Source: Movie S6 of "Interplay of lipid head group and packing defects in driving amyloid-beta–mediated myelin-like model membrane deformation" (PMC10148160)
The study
The authors add pre-seeded amyloid-beta 40 peptide to artificial lipid membranes of different composition, with no cells, and test over 24 h how lipid shape, packing and charge affect peptide binding, aggregation and the membrane itself.

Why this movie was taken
It is one of six FRAP (fluorescence recovery after photobleaching) films, covering three membrane compositions at 12 and 24 h. This one is listed as the myelin-like membrane (DOPC/BSM/DOPE/PI/DOPS plus cholesterol) after 24 h with peptide. A single giant unilamellar vesicle is imaged by confocal microscopy at its equatorial plane. Green is amyloid-beta 40 doped with 10% HiLyte Fluor 488-labelled peptide; the rhodamine-PE lipid channel is not shown. The white circle marks the region of interest for bleaching (nominal radius 2.2 to 2.4 µm; full laser power for 30 s). No clock, scale bar or label is printed, the frame interval is not given, and it is not stated whether the film starts before or after bleaching.

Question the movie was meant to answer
Does peptide fluorescence in the bleached region of the membrane change over time, and how far, as a measure of how mobile the bound peptide is?

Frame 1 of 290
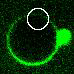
A giant vesicle of myelin-like lipids, including cholesterol and the anionic lipids PI and DOPS, carries a coat of amyloid-beta 40 after 24 h with pre-seeded peptide. HiLyte 488 reports the peptide, so the rim marks where it is bound to the bilayer. The lumen is only about half as bright as the surrounding solution, which suggests that the membrane still excludes most peptide. One dense peptide mass, about 3 µm across, sits against the outside of the vesicle. It is probably an aggregate, though its signal is saturated and the lipid channel is not shown, so a peptide-coated lipid bud or a small neighbouring vesicle remains possible.

The experiment tests whether this peptide can move. Mobile peptide would refill a bleached patch by sliding along the membrane or by exchanging with solution, whereas peptide locked into assemblies would leave it dark.

The membrane crossing the marked region has only about 4% of the peptide signal of the opposite pole, so bleaching has probably already happened. The coat brightens gradually away from this gap and is strongest on the opposite side. Peptide diffusing through the beam during the 30 s bleach could produce that gradient, but so could stray bleaching light or a coat that was uneven beforehand. Polarised light exciting an oriented dye unevenly around the rim could add to it. One frame cannot separate these.

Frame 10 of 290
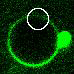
Peptide is starting to return along the membrane toward the bleached patch, so at least part of the coat seems mobile after 24 h. On the side away from the dense mass, the coat now continues as a thin, faint line almost to the marked region, where before it faded out about 1 µm short. The opposite flank has changed little, and inside the region there are only dim traces along the membrane's path, barely above noise.

Filling from the edge suggests that labelled peptide, alone or in small oligomers, is diffusing along the bilayer; binding from solution should brighten the whole patch more evenly. The vesicle also shifted by a few tenths of a micrometre, and the mass moved with it, so slight rotation or refocusing could contribute. The mass remains attached and saturated, so it cannot show whether it supplies peptide. The far side is still brightest, meaning the coat has not evened out.

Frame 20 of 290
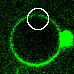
Peptide now spans the bleached patch: the coat crosses the marked region as a thin, broken but recognisable arc, where there were only traces before. The stretch between the patch and the dense mass has also become a continuous line, so both flanks are now joined. At least part of the coat is therefore probably mobile after 24 h.

The middle of the arc still lags, at roughly 60% of the signal at its two ends, which supports filling from the edges by diffusion along the bilayer. Some binding from solution is not excluded. The coat on the vesicle side away from the mass has dimmed by almost a fifth while the opposite pole is unchanged, which fits peptide draining toward the depleted side. A focus change could do the same locally, but imaging bleach should dim the opposite pole too.

The vesicle drifted about half a micrometre, but the mass kept its place on it, so in-plane rotation is an unlikely explanation. The patch remains far dimmer than the opposite pole, at a little over a quarter of its signal, so recovery is partial.

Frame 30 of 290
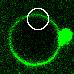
Peptide keeps returning to the bleached patch at about the same pace as before: the coat there gains roughly another 10% of the opposite pole's signal and reaches about 40% of it. The middle of the arc, which lagged, has caught up with the ends, so the patch is now filled evenly across its width. That is what diffusion inward from both edges produces once the peptide has had time to cross the patch, although binding from solution would also help to level it.

The membrane between the patch and the dense mass looks somewhat thicker and brighter, and the flank on the other side has gained a little too. Both flanks brighten by similar small amounts, so there is no firm sign that the mass is supplying the patch. Saturation would hide any loss from the mass.

The mass has tilted and crept about 0.3 to 0.4 µm along the rim toward the patch, so the earlier case against rotation was too firm. That shift is still far too small to carry unbleached coat across the patch.

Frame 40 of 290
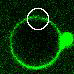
Peptide is still refilling the bleached patch, and the membrane there now carries a brighter, though beaded, coat, at about half the signal of the opposite pole. The flank away from the dense mass, grainy before, has sharpened into a nearly continuous line. Labelled peptide probably arrives by diffusing along the bilayer from both sides, although binding from solution could add to it. The beading may be small peptide clusters, but at this signal level it could equally be noise.

The mass-side flank has not gained further, so nothing here points to the mass as the source of the returning peptide. The mass keeps its place on the vesicle and now tapers onto the membrane toward the far pole, so peptide may be spreading at its base, or a different slice of it is in focus.

The vesicle drifted about 0.6 to 0.7 µm without changing size. The length of membrane inside the fixed region is almost unchanged, so the gain is not produced by the drift. The opposite pole remains much brighter, so recovery is still partial.

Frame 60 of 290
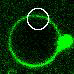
Peptide recovery in the bleached patch stays near half of the opposite pole's signal over this interval. The coat there brightened a little further midway, then slipped back, and it ends as a more even, less beaded arc across the marked region. The beads did not persist, so they were probably noise rather than stable clusters. A pause while a bright reservoir remains would fit a mobile fraction that has largely equilibrated beside peptide held in assemblies, or simply slow diffusion around the rim. Because the coat rose before it fell, frame-to-frame scatter is as likely.

The dense mass shifted roughly 0.8 µm along the rim away from the patch, while the brightest coat stayed at the opposite pole. The vesicle has probably turned several degrees, reversing the earlier creep, and the unmoved bright coat suggests that its gradient is not rigidly attached to the mass. The flanks are about as dim as the patch, so this turn could not have refilled it.

The mass keeps its tapered foot on the membrane, which favours a real, stable attachment over a passing focus effect. A curved, peptide-positive structure has appeared nearby, perhaps another small vesicle drifting in.

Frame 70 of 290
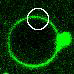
Peptide recovery in the bleached patch has picked up again, so the pause in the last note was probably not a plateau. The coat crossing the marked region is now a brighter, nearly unbroken arc at almost two thirds of the opposite pole's signal, with both halves similarly bright. The membrane between patch and mass has brightened along with it, and the other flank slightly. The opposite pole has not changed beyond its usual scatter. Peptide arriving by diffusion along the bilayer would lift the patch and its neighbouring coat together like this, and so would binding from solution. Since the opposite pole did not also gain, better focus of the whole equator is unlikely to be the cause, although a local tilt remains possible.

The mass has moved back about half a micrometre toward the patch, suggesting that the vesicle rocks rather than turning steadily. This turn would bring in coat from the mass side, which was no brighter than the patch itself, so it does not readily explain the gain. The mass remains broadly attached and saturated, showing no visible sign of dissolving to supply peptide.

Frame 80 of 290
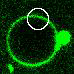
Peptide in the bleached patch holds its level without a clear gain. The coat still crosses the region as a nearly continuous arc, with no reliable difference between its two halves, so there is no visible filling front. The flanks are now close to the patch in intensity, with the mass-side flank broader and the other more continuous, while the opposite pole is still brightest. Patch and flanks recovering in step fits a mobile fraction redistributing along the bilayer over a broad depleted zone, with the gradient now lying farther around the rim. One more frame cannot separate this from slow binding of fresh peptide.

The vesicle drifted about 0.3 µm with little rotation, so turning probably did not refill the patch. The mass now shows a rounded body above a distinct foot on the membrane, perhaps tilted or seen in another slice. A compact peptide-rich body has entered near the far side, probably a free aggregate or small coated vesicle, and it is not touching the membrane in this plane.

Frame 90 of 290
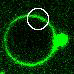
Peptide in the bleached patch has increased again: the coat there is now a thicker, brighter arc, strongest from mid-patch toward the dense mass, though still below the opposite pole. The strip between patch and mass is thinner and fainter than the patch itself. Diffusion in from the edges alone would not make the patch brighter than its neighbour, so peptide binding from solution, a small mobile cluster, or uneven focus may contribute.

The vesicle drifted about 0.5 µm while the mass moved a similar distance along the rim away from the patch. At the patch, that turn and drift nearly cancel, so the fixed region still samples much the same membrane and the gain is hard to blame on imported coat.

The mass stays saturated and attached, with a narrower foot blending into the coat, probably from tilt or a different slice. The compact peptide-rich body has moved away independently, confirming that it was not bound to this vesicle.

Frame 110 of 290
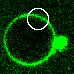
Peptide in the bleached patch holds its gain, with no net change after a brief dip. The coat now crosses the marked region as a thinner, continuous arc that runs unbroken into both flanks. The patch remains about a sixth brighter than the strip beside it toward the mass, as it was before, so that excess is not a passing focus effect. A likely cause is dye orientation: a fluorophore held at a fixed angle to a membrane absorbs polarised laser light unevenly around a vesicle's rim (PMC7881160), and the strip lies at a different angle from the patch. Local binding from solution is then not needed. A nearly level coat around the patch fits a mobile fraction spreading along the bilayer, but the far pole is still brighter, so exchange around the whole rim is slow or part of the peptide is held in assemblies.

The mass slid about 0.5 µm farther from the patch while the vesicle barely drifted, probably by slight rotation. Its foot first thinned, then returned longer and thicker. Such reversal points to tilt or a different slice rather than steady peptide spreading from the mass, which remains saturated and attached.

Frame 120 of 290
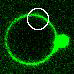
Peptide around the bleached patch evens out a little further. The patch itself has no clear net gain, but both flanks have brightened slightly: the strip between patch and mass, patchy before, is now a smooth continuous line, and the coat on the other flank is fuller. The opposite pole is somewhat dimmer in this frame and remains the brightest part of the coat. A smaller difference between depleted and unbleached membrane is what lateral diffusion of a mobile peptide fraction would produce, but the dip at the far pole is barely larger than its usual scatter, so draining there is not established.

The vesicle drifted about 0.3 µm toward the mass side, and the mass moved with it, with at most a slight turn back toward the patch. Rotation therefore brought in little unbleached coat. The mass is still saturated and broadly seated on the bilayer, and its foot has shortened again. This supports tilt or a changing slice over steady spreading, and gives no sign that the mass is dissolving to feed the coat.

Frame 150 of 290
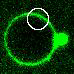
Peptide is still redistributing slowly, and the bleached patch gains little. The coat there is somewhat broader in the half toward the dense mass, and the flank away from the mass has become a smoother, more continuous line. The far pole remains brightest, but only modestly, as expected if a mobile fraction is levelling around the bilayer. On the way, the coat was briefly broken just outside the patch and then rejoined, so this was probably movement or defocus rather than peptide loss.

A small bright corner has appeared on the membrane between the mass and the far pole, with a flatter stretch leading to it. It could be a peptide cluster bending the bilayer or a small bud, but it is seen only at the end of the interval, and vesicle movement during the scan could produce such a step.

The mass first slid away from the patch, then returned about 0.4 µm closer, and its foot lengthened and shortened again. The vesicle is still rocking, with no visible sign that the mass dissolves.

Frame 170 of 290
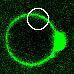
Peptide in the bleached patch shows no clear gain. The coat remains a continuous arc, about equally strong across the patch, and is only modestly weaker than the opposite pole. This fits a mobile fraction that has largely levelled along the bilayer, with very slow exchange or immobile peptide behind the remaining difference.

The dense mass changes more. It first becomes pointed, then by the end it is a slab about 4 µm long along the membrane, protruding about 2.5 µm instead of about 3 µm. A soft, peptide-rich body wetting the bilayer could do this, but its earlier reversals make tilt likelier. The vesicle keeps its radius of about 5.5 µm, so the focal plane has stayed close to the equator; a roll of the vesicle would show a different slice of the mass without changing that outline.

The bright corner beyond the mass persists, so my suggestion of a scan-induced step is less likely. It now lies closer to the mass, where the membrane bends into its foot; a peptide cluster, small bud or local deformation at the contact are all possible.

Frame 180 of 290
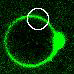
Peptide in the bleached patch stays level, with no clear net gain. The coat remains an unbroken arc, dimmer only at its mass-side edge and by no more than the usual scatter, so there is no filling front. The coat on the far flank looks grainier, while the opposite pole is still modestly brightest. A mobile fraction near equilibrium would behave this way, with slow exchange or assembled peptide behind the remaining difference.

The mass has gone from a blunt slab to a rounded, tapering body, with a thick peptide-rich foot about 2.5 µm long running along the membrane toward the opposite pole. The foot ends at the bright corner, so that corner is probably the foot's outer edge rather than the separate cluster or bud I suggested. Peptide could be wetting the bilayer here, but earlier lengthening reversed, so tilt or another slice remains likelier. The vesicle drifted about 0.4 µm without clearly changing size.

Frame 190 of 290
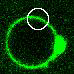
Peptide around the bleached patch stays close to level, with no clear net gain. The coat in the patch is brightest at the end away from the dense mass and thins toward it, much as before. The vesicle drifted about 0.4 µm, and the mass moved roughly 0.8 µm farther along the rim from the patch, consistent with the rocking seen earlier. Such a turn would carry flank coat into the marked region, so the bright end cannot be counted as diffusive recovery. The mass-side strip is now longer, thin and continuous.

The mass's foot is shorter, and beyond it a thinner stretch leads to a separate peptide-rich corner nearer the opposite pole. If this is the corner seen earlier, calling it the foot's outer edge was probably wrong: a cluster or small bud fits better. It appears to have moved farther than the mass, so it may be sliding on the bilayer, though a different slice or a newly visible feature is possible. The shortening again argues against steady wetting.

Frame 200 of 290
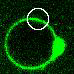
Peptide in the bleached patch has spread more evenly, and the brighter part of the patch now reaches about nine tenths of the opposite pole. The bright coat that sat at the end away from the dense mass now reaches past mid-patch, while the opposite pole has not changed. The vesicle drifted about 0.4 µm and the mass moved with it, leaving at most a slight turn, so rotation explains little of this extension. Lateral redistribution of mobile peptide fits, but focus could still contribute.

Both flanks are fainter than the patch, which edge-fed diffusion alone would not produce. Polarised excitation of oriented dye could dim these stretches, so the similarly oriented opposite pole is probably the fairer reference.

The mass's foot is shorter and blunter, and the peptide-rich corner now lies farther beyond it, though less prominent. This favours a separate cluster or bud, perhaps sliding on the bilayer, although a changing slice could also shift it.

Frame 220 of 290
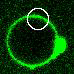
Peptide in the bleached patch holds its recovery and is spread a little more evenly. The bright coat extends through mid-patch toward the mass-side edge and locally matches much of the opposite pole. The vesicle drifted about 0.6 µm and the mass moved with it, with little sign of turning and a similar length of membrane inside the region, so motion explains little of this. A mobile fraction levelled along the bilayer fits, though the flanks still look weaker, as polarised excitation could produce.

The clearer change is at the peptide-rich corner, which first blunts into a broad thickening and now appears as a small outward point at the opposite pole, roughly 2 µm farther from the mass. Since the mass kept its place on the rim, rotation in this plane cannot explain that. A cluster or small bud sliding on the bilayer is more plausible, but a different feature entering focus is possible.

The mass is again rounded with a tapered foot, another reversal consistent with tilt or a changing slice.

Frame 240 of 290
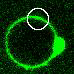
Peptide in the bleached patch stays recovered, with no clear further gain. The coat's stronger part shifts toward the mass side midway through the interval and ends on the side away from the mass, thinning toward the mass-side edge. Such switching looks like noise or focus, not a filling front. The flank away from the mass is smoother and fuller, so a mobile fraction that has nearly levelled along the bilayer still fits. The vesicle drifted about 0.3 µm and the mass followed with little turning, so rotation imported little coat.

The outward point at the opposite pole disappears into a smooth, thick coat, then a point returns about 1 µm farther from the mass, while a second small peptide-rich bump lies between it and the mass. My earlier single sliding cluster now looks less secure: several small clusters or buds, moving in and out of the focal plane, explain this at least as well.

The mass ends blunter and broader-based, probably by tilt or a different slice, with no visible dissolution.

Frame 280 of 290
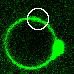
Peptide in the bleached patch now matches the opposite pole, so most of the bound peptide in this stretch has probably exchanged since bleaching. The bright coat crosses much of the patch and continues onto the flank away from the mass. Most of the match comes from the patch, which gained about 14%; the opposite pole is slightly dimmer than at the start of the interval, but within its usual range. The large immobile fraction I offered earlier for the patch's deficit now looks less likely. Drift of about 0.3 µm did not put more membrane into the region, so it does not explain the gain.

A compact thickening formed in the patch more than once, then gave way to a longer band with a faint outer edge. A mobile cluster passing through the patch could do this and would lift its signal, as could membrane movement during the scan, so the last part of the gain may be local. The sides stay weaker and grainier than both poles, as polarised excitation of oriented dye would predict.

The outward points near the opposite pole vanished early and did not return, suggesting that clusters or buds left the focal plane or flattened. The mass remains attached and saturated, with no visible dissolution.

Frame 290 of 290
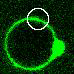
Peptide in the bleached patch holds its recovery to the end of the film. The coat is a continuous arc there, about as bright as the opposite pole and thinner toward the dense mass. The flank away from the mass has changed from a grainy band into a smoother line, and the membrane beside the patch has lost its flattened corner. Since the vesicle barely drifted, the earlier kink was probably brief membrane movement or a scan effect. The faint outer edge in the patch remains but is weaker, so a small peptide cluster is still possible.

From a nearly dark start, this much refilling suggests that much of the bound peptide is still mobile after 24 h. Lateral diffusion and exchange with solution remain unresolved, and without a pre-bleach frame the immobile fraction cannot be fixed. The mass now tapers onto the membrane at both ends, probably through tilt; it was not bleached, so its internal mobility remains untested.

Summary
Amyloid-beta 40 coats a myelin-like giant vesicle as a thin layer on the bilayer, beside a dense peptide mass on its outer face. The membrane holds no motor or energy supply, so peptide can return to a bleached patch only passively, by lateral diffusion, exchange with solution or release from a store. No clock or frame interval is given, and each of the 30 exposures is held for about ten frames, so times are frame numbers. At frame 1 the patch was almost dark, and the coat rose gradually to a maximum at the opposite pole. Faint peptide bridged the patch by frame 20, with its middle still lagging behind its ends, and the patch was evenly filled by frame 30. It reached about half of the opposite pole's signal by frame 40, about 80% by frame 120, and matched it by frames 280–290. Patch and near flanks recovered together, half of the gain coming within about 50 frames. Meanwhile the coat on the side away from the mass dipped by about 12% from frames 1–19 to frames 20–119. Edge-first filling with draining of neighbouring coat favours diffusion along the bilayer, though the dip rests on two early exposures. The opposite pole did not dim measurably, yet the visible rim gained about 60% overall, so peptide also came from elsewhere: membrane above and below the plane, solution, or the mass. The mass stayed attached and saturated throughout while the vesicle drifted and rocked.

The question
Yes: peptide fluorescence in the bleached membrane rises from about 4% of the opposite pole's signal (frame 1) to about half (frame 40), about 80% (frame 120) and full equality (frame 290). Much of the bound peptide therefore appears mobile after 24 h. The movie answers the question only partly. The increase is clear, but its extent is relative: there is no pre-bleach frame, a cluster in the patch may inflate the last gain, and drift changes which membrane lies in the fixed region. The frame interval is unknown, so no half-time in seconds or diffusion coefficient follows. In the companion films, the myelin-like vesicle at 12 h also recovered almost fully (about 95% of its opposite pole), whereas the DOPC/BSM/cholesterol and PIP2-containing vesicles at 24 h reached only about 40–45% over a similar number of exposures. That suggests more mobile or exchangeable peptide on the myelin-like membrane, but each film is a single vesicle with unknown timing and a different bleached fraction.

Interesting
First, at frame 1 the coat is depleted well outside the marked region. Peptide may have diffused through the beam during the 30 s bleach, which would make it quite mobile; stray light or an uneven coat could also explain this, and dye orientation exaggerates the gradient. Moderate confidence. Pre-bleach images and a much shorter bleach would test it.

Second, the dense mass persists beside a mobile coat, suggesting two peptide states, one assembled and one free to move. The coexistence is clear, but the mass's nature is not: saturation hides exchange, and its changing foot is probably tilt. Bleaching the mass alone at lower gain, with the lipid channel and an amyloid dye, would separate aggregate, coated bud and reservoir.

Third, late in the film the sides stay weaker than the bleached patch and opposite pole, at about 65% of their signal on the side away from the mass. Peptide-bound dye may be oriented on the bilayer, so polarised light excites it unevenly, as known for other membrane fluorophores (PMC7881160). Moderate to good confidence, because the companion vesicles show weaker sides in the same orientation, including one bleached at a different place. Rotating the excitation polarisation should move the dim stretches.

